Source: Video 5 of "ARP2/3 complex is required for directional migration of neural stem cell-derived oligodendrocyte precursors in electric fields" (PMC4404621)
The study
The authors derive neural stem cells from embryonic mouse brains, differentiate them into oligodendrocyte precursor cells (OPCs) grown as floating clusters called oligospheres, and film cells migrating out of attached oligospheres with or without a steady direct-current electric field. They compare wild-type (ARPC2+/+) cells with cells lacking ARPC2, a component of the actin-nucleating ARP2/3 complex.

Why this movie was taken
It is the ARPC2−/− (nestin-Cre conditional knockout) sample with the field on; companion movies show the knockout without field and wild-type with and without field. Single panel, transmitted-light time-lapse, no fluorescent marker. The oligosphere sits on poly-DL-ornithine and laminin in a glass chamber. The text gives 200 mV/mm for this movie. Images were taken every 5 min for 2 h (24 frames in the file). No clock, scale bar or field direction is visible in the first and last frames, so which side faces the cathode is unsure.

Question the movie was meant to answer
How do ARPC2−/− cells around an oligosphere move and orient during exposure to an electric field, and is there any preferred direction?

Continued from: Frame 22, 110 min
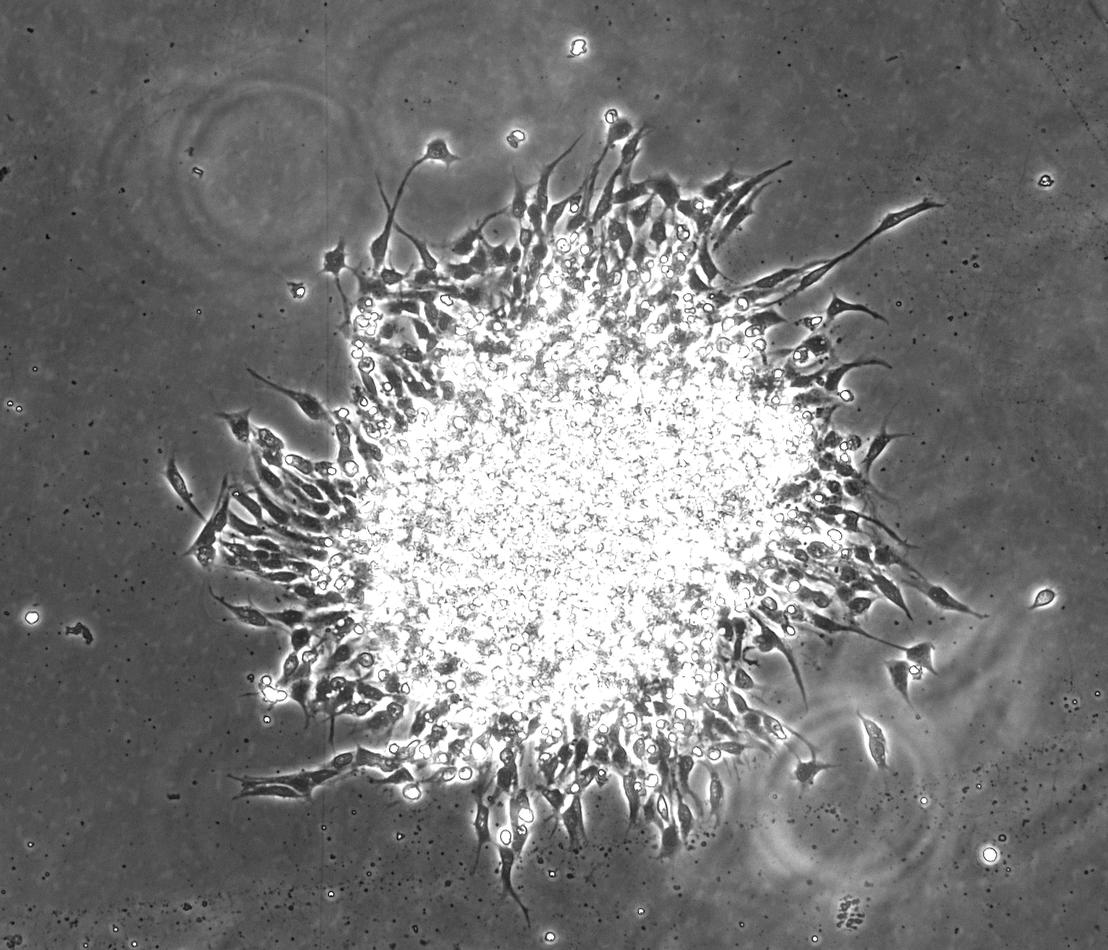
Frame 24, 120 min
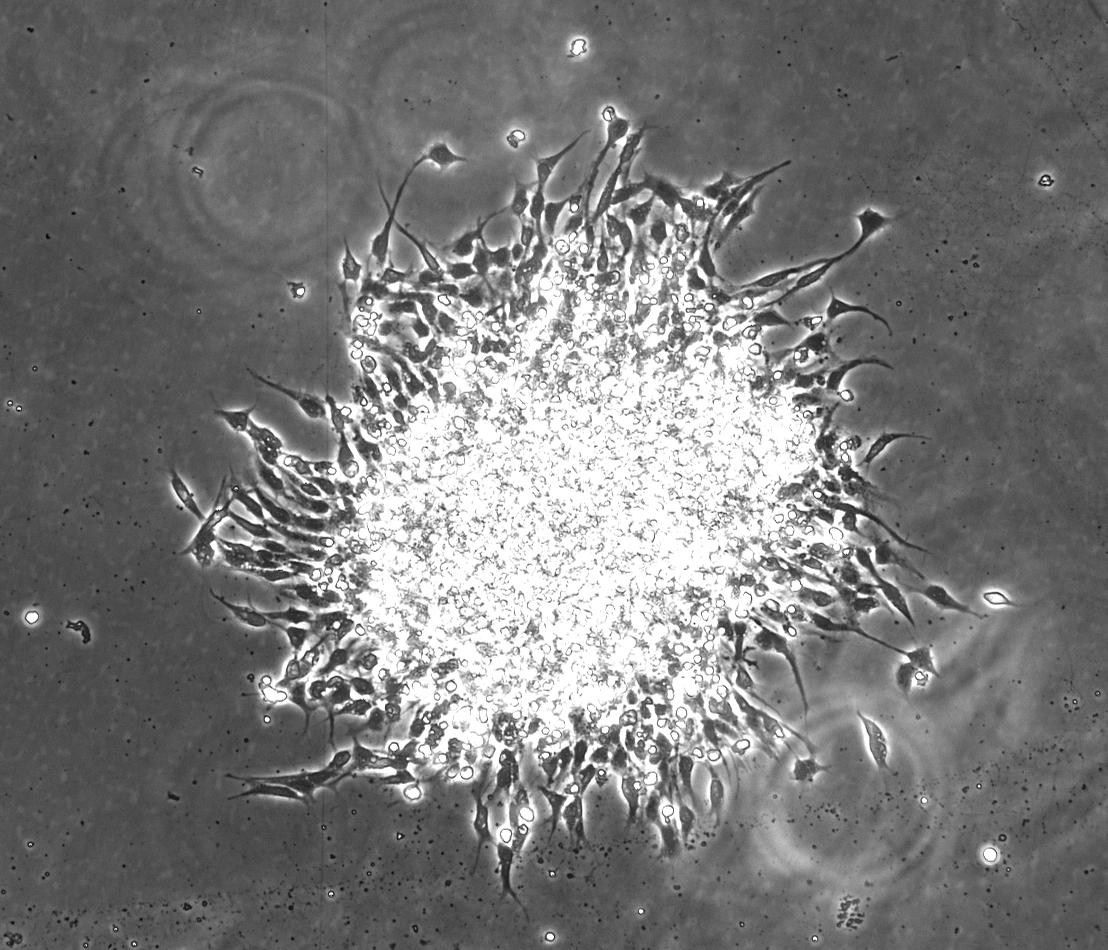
The ARPC2-null OPCs end the recording still motile, but several now give up ground. The upper-right leader withdraws its long outward tip by 115 min and by 120 min is a blunt triangle nearer the sphere, still on its tether. Its front adhesions probably released before its rear ones, so myosin shortening pulled it backward; contraction does not always secure ground. The detached right-hand cell re-elongates and glides steadily back toward the sphere, trailing a thin process, while nearby debris stays put, so this looks like active reversal.

At lower right, one cell retracts its downward process and gathers against its neighbour. A right-rim cell drops its upright process and lengthens outward, the star at upper left slims into an upward spindle, and the bottom tip shortens slightly.

Over two hours, protrusion, contraction and front switching all continue without ARPC2, yet they yield no clear shared heading. Averaged evenly around the rim, the net sideways shift is only about a twentieth of a cell length, rightward, and is not distinguishable from zero across the rim. With the field direction unmarked, this cannot be called cathodal or anodal.

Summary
OPCs leave the attached oligosphere by extending a process, gripping laminin and pulling the body forward. Without ARPC2, protrusion probably relies more on formin-built filaments and myosin contraction. At 0 min, polarised cells already surround the core. By 16 min they are mainly reshaping processes; by 31 min several cell bodies have advanced, including leaders at upper right and lower right. One right-hand cell detaches by 31 min, and a lower-right pair or cell by 42 min.

The cells then cycle through extension, contraction and re-aiming. The upper-right leader broadens by 63 min, reaches furthest as a spindle around 94–110 min and partly withdraws by 120 min. The lower-left pair extends leftward from about 78 min. The detached right-hand cell is farthest out at 104 min, then returns toward the sphere until 120 min. The left spindle gains little, and the top leader loses its fork by 78 min and shifts slightly leftward. Motility persists, but progress is uneven and often reversible. In other work, fibroblasts depleted of Arp3 kept moving at near-normal or moderately reduced speed but wasted it on unproductive turns (PMC7882613), a pattern these reversals resemble.

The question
This movie answers the question partly. ARPC2−/− cells extend, retract, detach, turn and travel during the stated field exposure, and their orientation stays largely radial. Averaged evenly around the rim, the net shift is rightward but only about a twentieth of a cell length over two hours. It varies enough around the rim to be compatible with zero, and it shrinks by about a third when the single detached cell is left out. The no-field knockout movie shows no net sideways shift.

The same measurement changes sign when the field is reversed in the wild-type companion movie, so it can detect steering. It found no clear shift in the other wild-type field movie, so it can also miss a modest response. A weak rightward bias therefore remains possible: the upper-left leader bends rightward and right-rim cells lengthen outward, but the lower-left pair extends left and bottom tips point downward. Field direction is unmarked here, so neither cathodal nor anodal steering can be judged. Rim tissue shifts less between frames in both knockout movies than in the wild-type movies, consistent with slower movement without ARPC2. This is not proof, because few spheres are compared and the wild-type spheres are flatter and more spread.

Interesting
The fastest obvious traveller is the detached right-hand cell, often compact and bright (63–94 min). Loose particles drift leftward while it moves rightward, so it is probably crawling. Losing neighbours may free it to move with weak adhesion; it could also be a different cell type. The movement is clear, but the mechanism is uncertain. Stain for OPC lineage and microglial markers, and image actin and adhesions with and without myosin inhibition.

A second spindle-shaped body emerges at the base of the upper-left leader's tether at about 16–21 min, climbs it until about 63–73 min and slips back by 110–120 min. Because it moves separately from the leader, it is probably a follower cell using the leader's process as a track. Nuclear and sparse membrane labels would confirm this.

Several right-rim cells grow curved processes from about 83 min. This could reflect tip steering along the field, uneven laminin, neighbour avoidance or poor front stabilisation without ARP2/3. The curvature is clear, but the cause is a guess. Measure curvature with the field off and reversed, and in wild type.

